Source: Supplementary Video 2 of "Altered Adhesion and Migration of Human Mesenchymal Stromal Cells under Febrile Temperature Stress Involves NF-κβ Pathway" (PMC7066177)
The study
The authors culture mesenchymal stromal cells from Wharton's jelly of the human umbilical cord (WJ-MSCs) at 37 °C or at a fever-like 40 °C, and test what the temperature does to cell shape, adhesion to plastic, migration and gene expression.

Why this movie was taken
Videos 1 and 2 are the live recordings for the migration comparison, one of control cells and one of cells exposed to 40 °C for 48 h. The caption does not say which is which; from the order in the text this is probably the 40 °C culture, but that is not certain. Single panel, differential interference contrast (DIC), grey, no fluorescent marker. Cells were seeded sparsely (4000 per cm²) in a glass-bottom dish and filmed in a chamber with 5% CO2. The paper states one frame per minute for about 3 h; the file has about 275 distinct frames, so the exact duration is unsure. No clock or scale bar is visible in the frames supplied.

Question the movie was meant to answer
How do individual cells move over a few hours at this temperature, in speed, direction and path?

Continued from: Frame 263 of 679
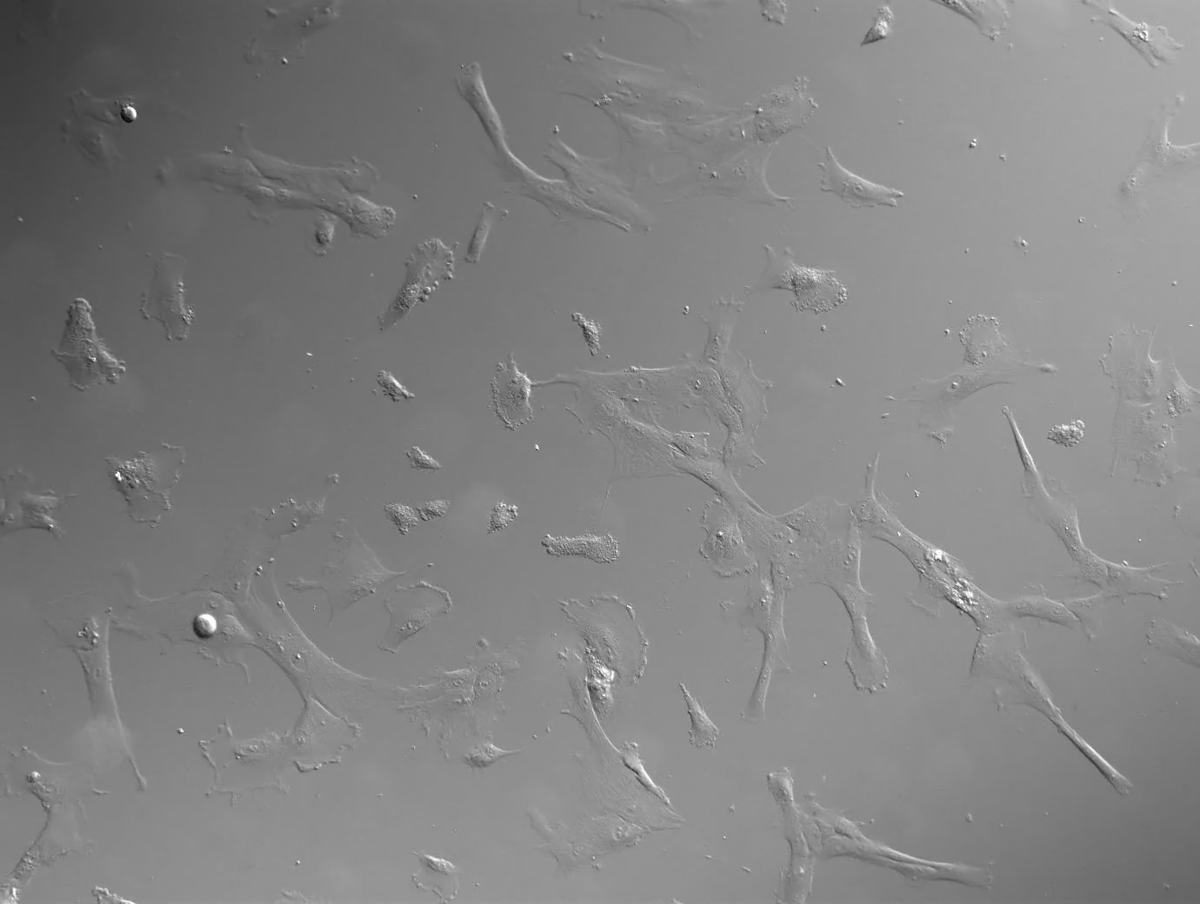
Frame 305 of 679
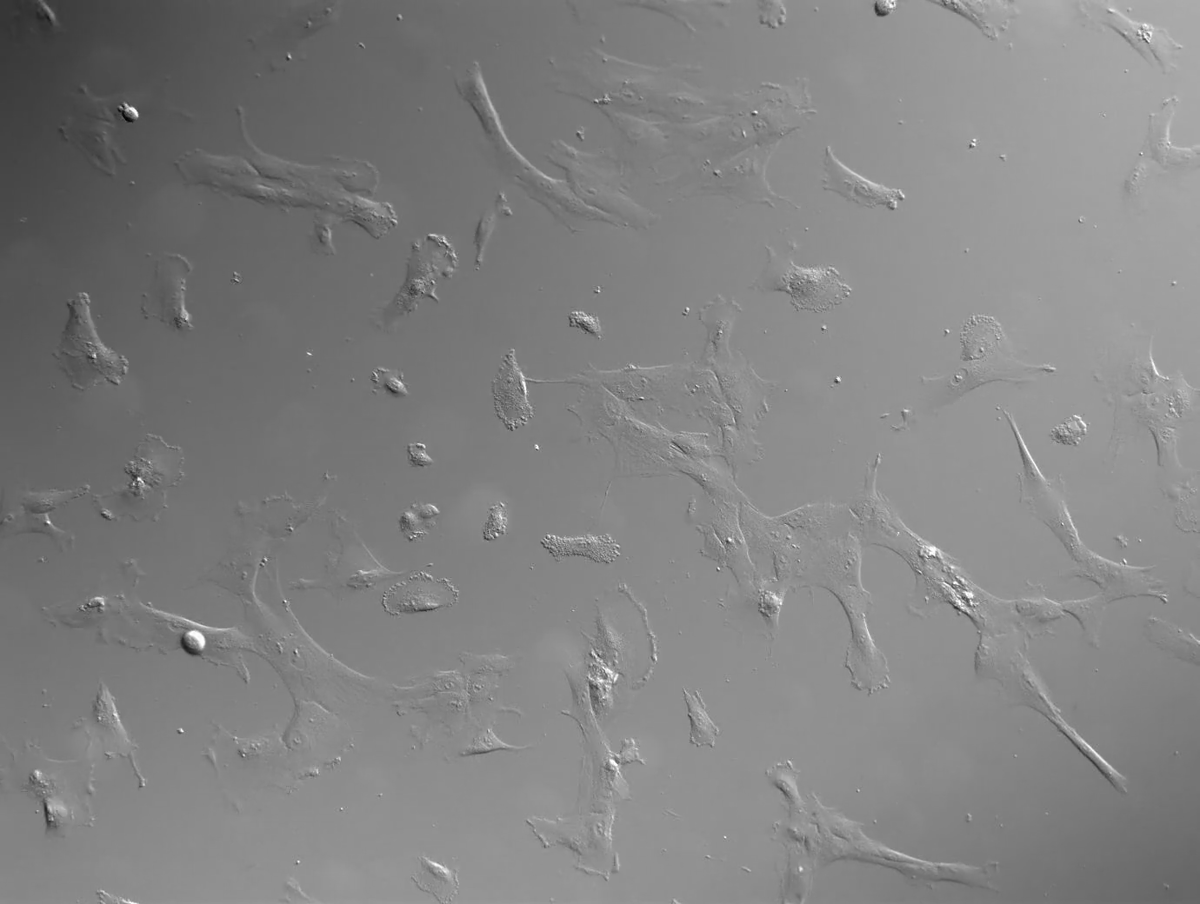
Attached cells keep failing at their weakest anchors, and the body left behind shortens within a few frames. Beside the tethered ball, a broad sheet begins to gather into a taut ridge early on, probably as myosin II pulls across its remaining adhesions. The ball shifts slightly with it, suggesting it rides on that cell; it is still undivided. At nearly the same time the central group's long lower-left leg releases its foot and recoils into a refractile knob near the body, which then hardly changes, so re-extension remains much slower than release. To the right of the ball, a thin cell condenses around its centre but keeps a ruffled rim.

Late on, the left limb of that cluster severs in one step, leaving an anchored spindle below. In the same step the lower-central cell loses its right foot and draws its sheet into a narrow column, shifting the former two-lobed body on its edge, which now shows as a ruffled stub and a refractile lump. The lower-left corner cell contracts a few steps afterward. These cells are far apart, so shared tension cannot explain the timing; with several releases in every interval, chance is enough.

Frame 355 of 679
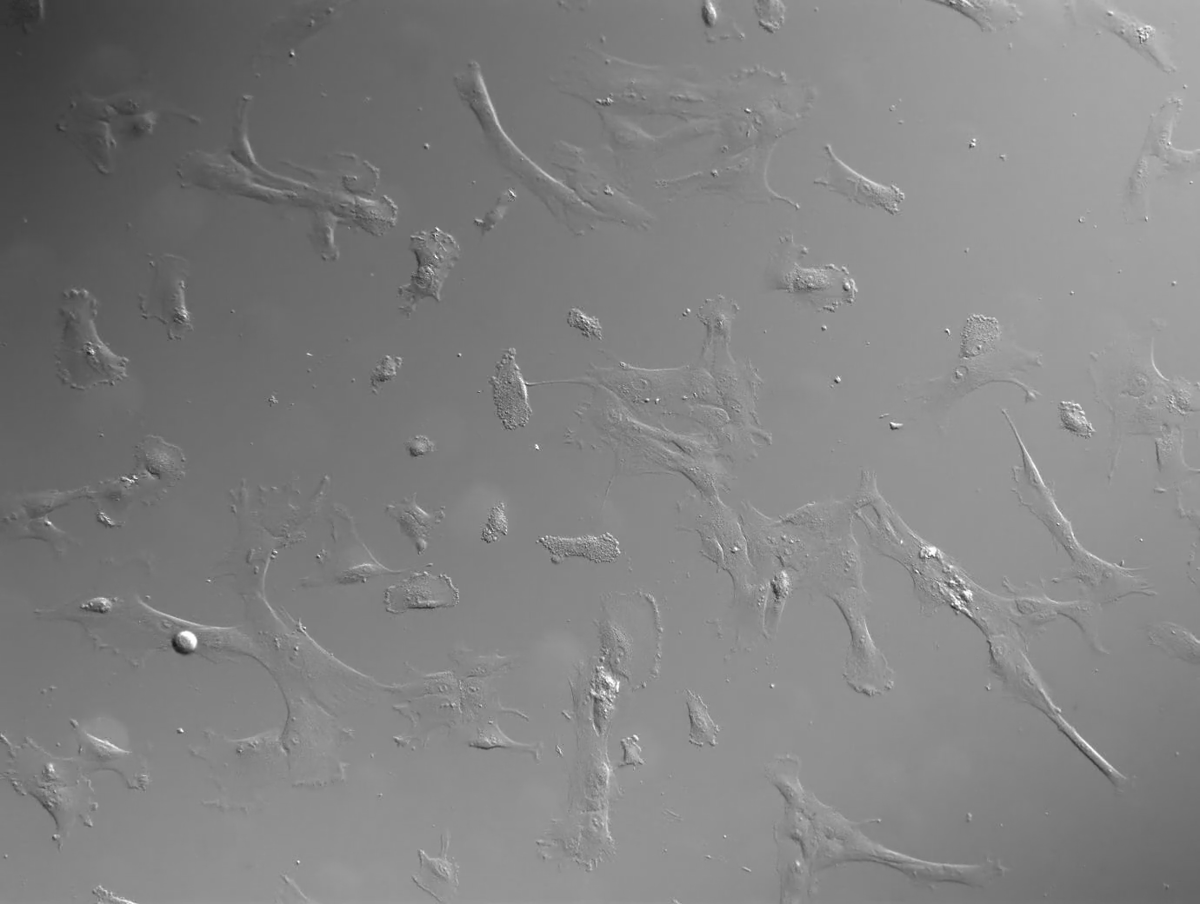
Recovery from the last contractions dominates, with little travel. The lower-left corner cell, just contracted, re-extends several ruffled prongs. The spindle beside it does the opposite: it draws in its upper leg and settles as a short ridge close to its lower anchor, still holding on by thin processes. The pale disc beside it has kept one place since the start and is probably out-of-focus material, so it is no sign of a new lamella.

At the left edge, the recoiled cell gradually reaches its granular neighbour again. That neighbour's granular mass shifts into its forward sheet, leaving a narrow trailing strand: modest advance, probably pulled by contraction.

The lower-central cell loses its left foot and then broadens at its base, while the ruffled stub on its side separates from the lump it had touched. That lump flattens onto the cell, so the earlier two-lobed body may have been two daughters lying together, although an unequal split of one cell is possible. Above the lower-left cluster, two granular cells that had been separate since the start, and have drawn together, spread as one angular patch with a groove still between them; this is contact, not division. The upper-left ball flattens. The tethered ball stays round and undivided.

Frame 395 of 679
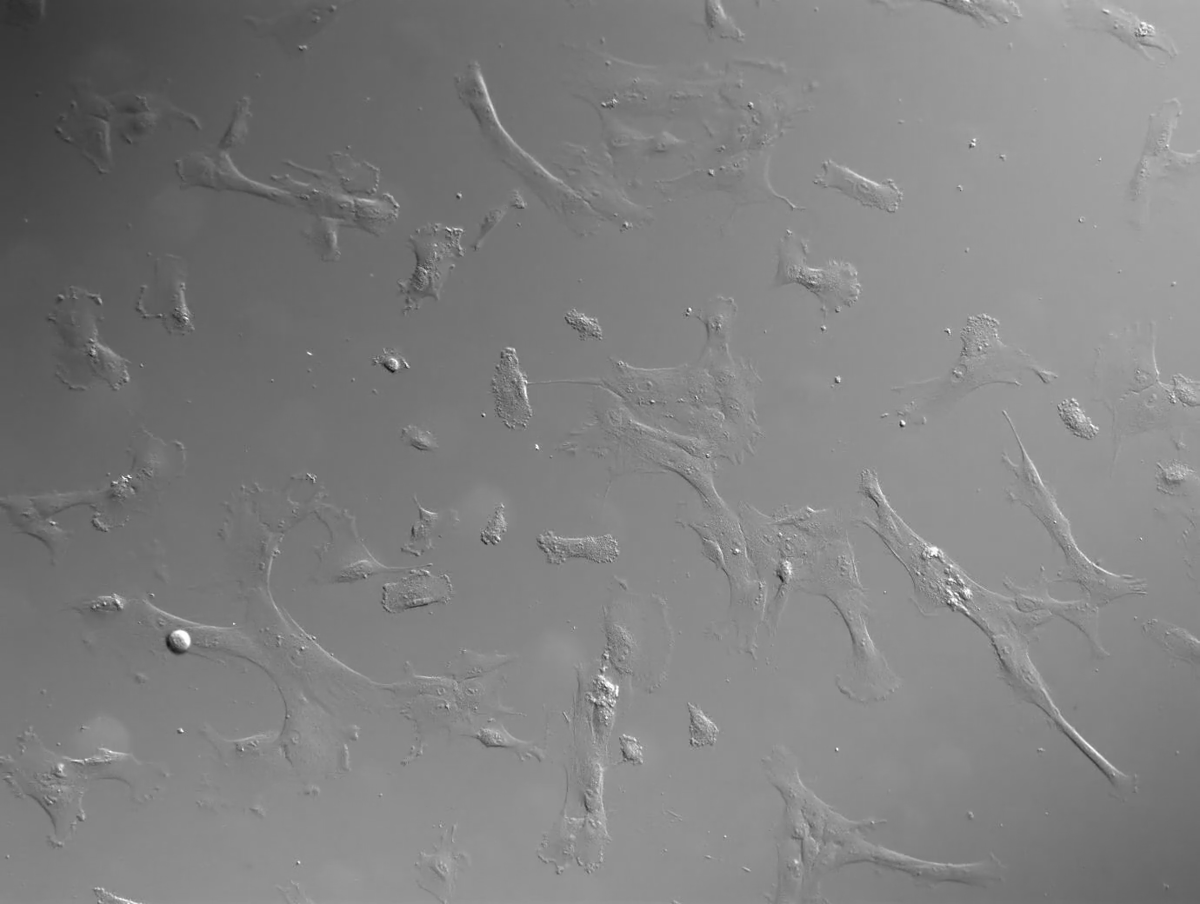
Release and re-adhesion continue side by side, and again the losses are quicker. The long granular spindle at right parts from the central group early to mid-interval. Its freed tip draws into a blunt end while the rest stays nearly fixed, so its other adhesions probably carry the load. At the right edge, a cell's lower limb also separates into a compact granular body. Later, two small isolated cells left of the centre contract, one into a refractile knob; contraction is likelier than mitosis because its margin stays irregular.

Recovery is more gradual: the arched cell rebuilds its left process, and the crescent-shaped cell near the upper group smooths its granular end into a broad, thin, ruffled fan, as renewed actin polymerisation would produce.

In the lower-left corner, the spindle shifts late toward its larger neighbour and lengthens against it, so a cell that had lost its upper anchor is taking a new hold. The tethered ball shifts slightly with its host, still undivided.

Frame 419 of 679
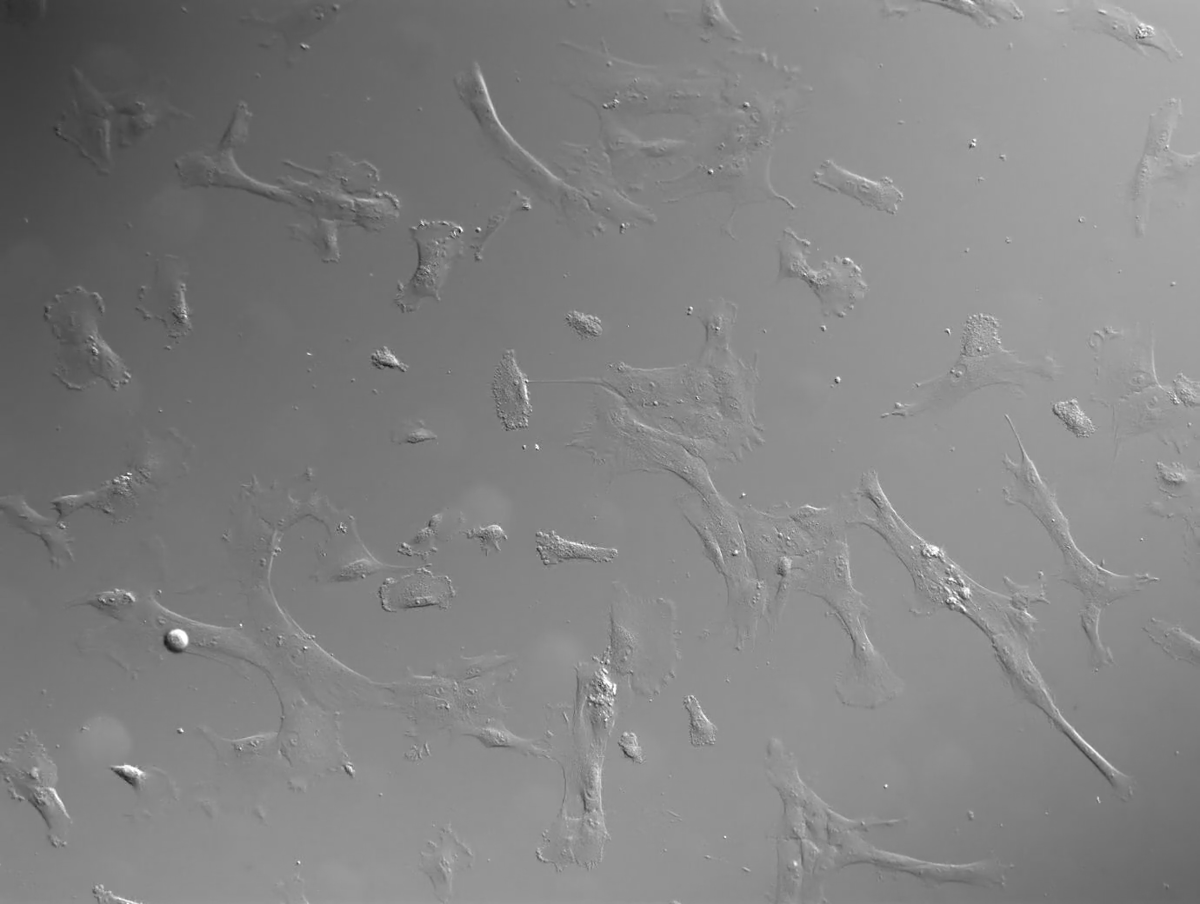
Two separate links on the left side give way in the same last step, after most of the interval passed with little change. In the lower-left corner, the spindle stays stretched straight against its neighbour as a thick ridge. It then breaks free and collapses into a small refractile body, while the neighbour draws back the other way. Recoil on both sides suggests that the link was loaded, probably by myosin II, until an adhesion or contact failed.

At the left edge, the long cell parts again from its granular neighbour, so the contact remade earlier was short-lived. On the right, one step sooner, the long spindle's side branch loses its neighbour and shortens into a ruffled stub. These failures are far apart and not all in one step, and the rest of the field changes no faster than usual, so chance explains their closeness and a shared disturbance need not be invoked.

Left of centre, the recently contracted refractile knob flattens into an irregular spindle, arguing against mitosis. Of the two granular cells that had drawn together above the cluster, each now regains a separate body with a thin contact between them. The tethered ball remains undivided.

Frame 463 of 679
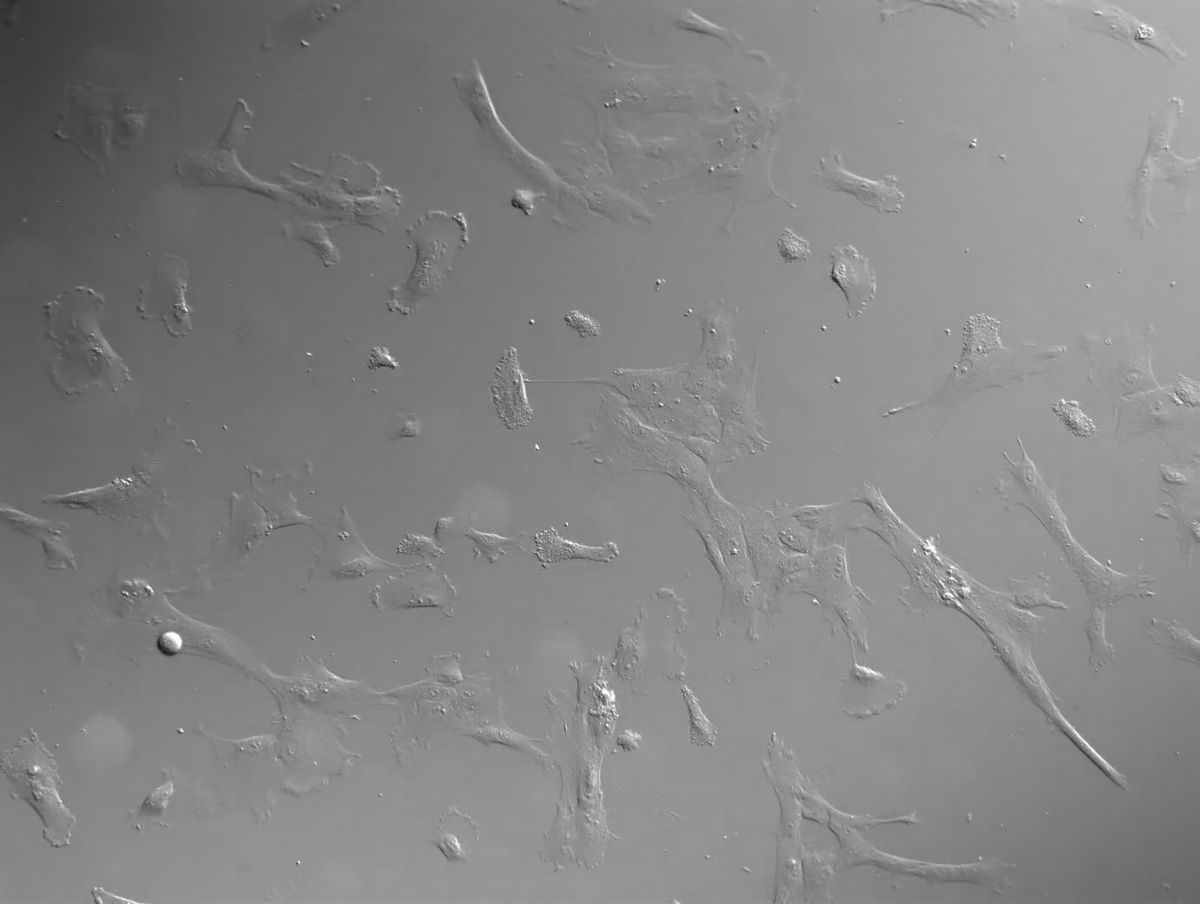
The lower-left cluster loses its tall arching limb in one early step, and both sides recoil: the upper part gathers into a separate granular cell, while the stump collapses onto the cluster as a jagged ridge. The limb narrows at one point just before it breaks. Its smooth inward curve had suggested tension, and this two-sided shortening supports it, probably from myosin II pulling until the narrow neck or a contact failed. The upper cell then slowly rebuilds a ruffled sheet, so its adhesions and actin-driven protrusion survived.

A step or two earlier, the crescent-shaped cell near the upper group parts at its waist into a piece that becomes a knobbly ball and another that later spreads; a small cell at the bottom condenses as the limb goes. This is the busiest moment in the recording, but the failures follow one another and the quieter cells change at their usual pace, so a missing stretch of recording is unlikely. Later, the thin strand beside the long arched cell balls up, and the central group's right leg thins above its foot, where a refractile ridge forms.

The collapsed corner spindle begins to flatten, whereas the tethered ball remains undivided.

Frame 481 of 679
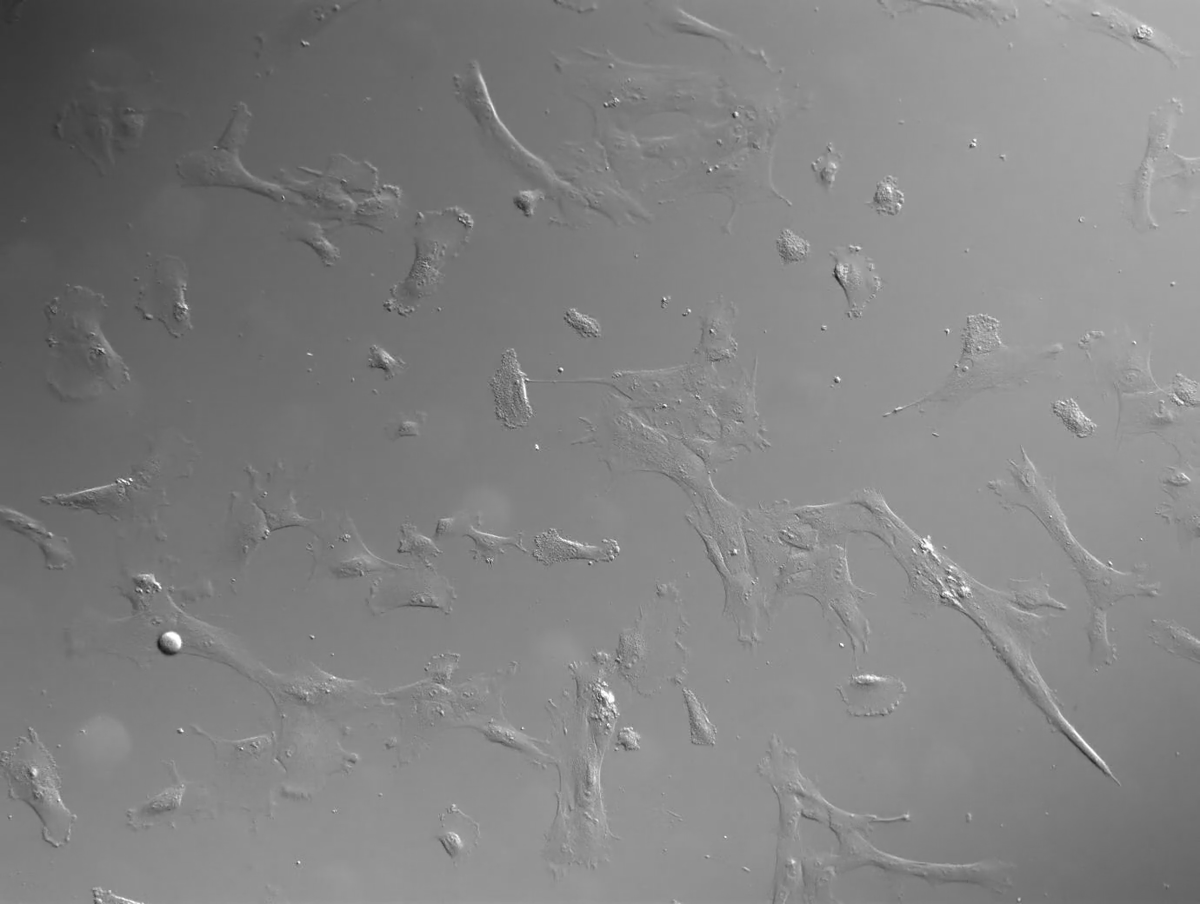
Another cell narrows to breaking point: in the upper right, a short two-ended cell keeps its waist for most of the interval, then parts in one quick step into two compact, knobbly bodies. Because it was elongated and attached beforehand, with no rounded stage, contraction severing a thin middle between two adhesive ends seems likelier than cytokinesis, though two touching cells could look the same. The central group's right leg yields more slowly. It is drawn out until only a fine strand joins it to the foot, which stays spread as a ruffled half-disc with a thick, refractile rear. The foot therefore keeps its adhesions, and it may be a small separate cell rather than part of the leg.

In the lower-left cluster, the broad lower sheet draws back midway, leaving small knobs and a remnant at its former edge, as rapid retraction with incomplete adhesion release would.

Re-spreading is slower: the collapsed corner spindle flattens and sends out prongs, while a compact granular body above the cluster becomes angular and ruffled. The tethered ball stays undivided.

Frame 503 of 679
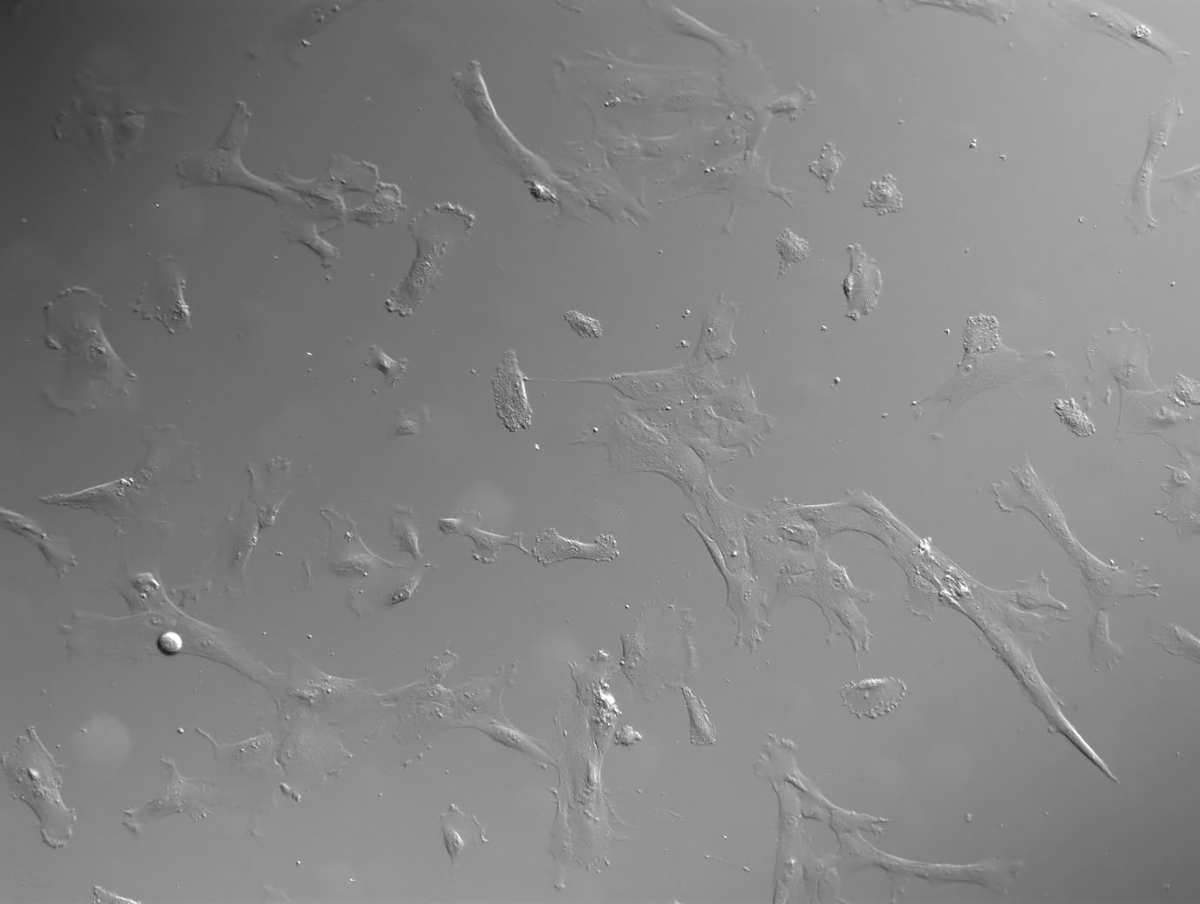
The cells above the lower-left cluster let go of each other and reshape. Midway, a low sheet there loses its broad hold in one step and gathers into a narrow curved strand beneath its small neighbour. Just afterward, the branched cell to the left loses its link and shortens sideways into an upright spindle. One release may have loaded the next, probably through myosin II tension, although only their closeness in time and place supports that. At right, the arched cell pulls in the tip of its rebuilt left process while its granular body stays put, so release again yields little travel.

Not every thin link fails: the straight strand between the central group and its small granular neighbour persists, with both ends nearly fixed, so its adhesions probably match its load.

The small body beside the long curved cell, upper centre, contracts onto that cell's edge. More gradually, the small lower-left cell fans prongs toward the cluster, and the sheet beyond the tethered ball broadens. The ball stays undivided.

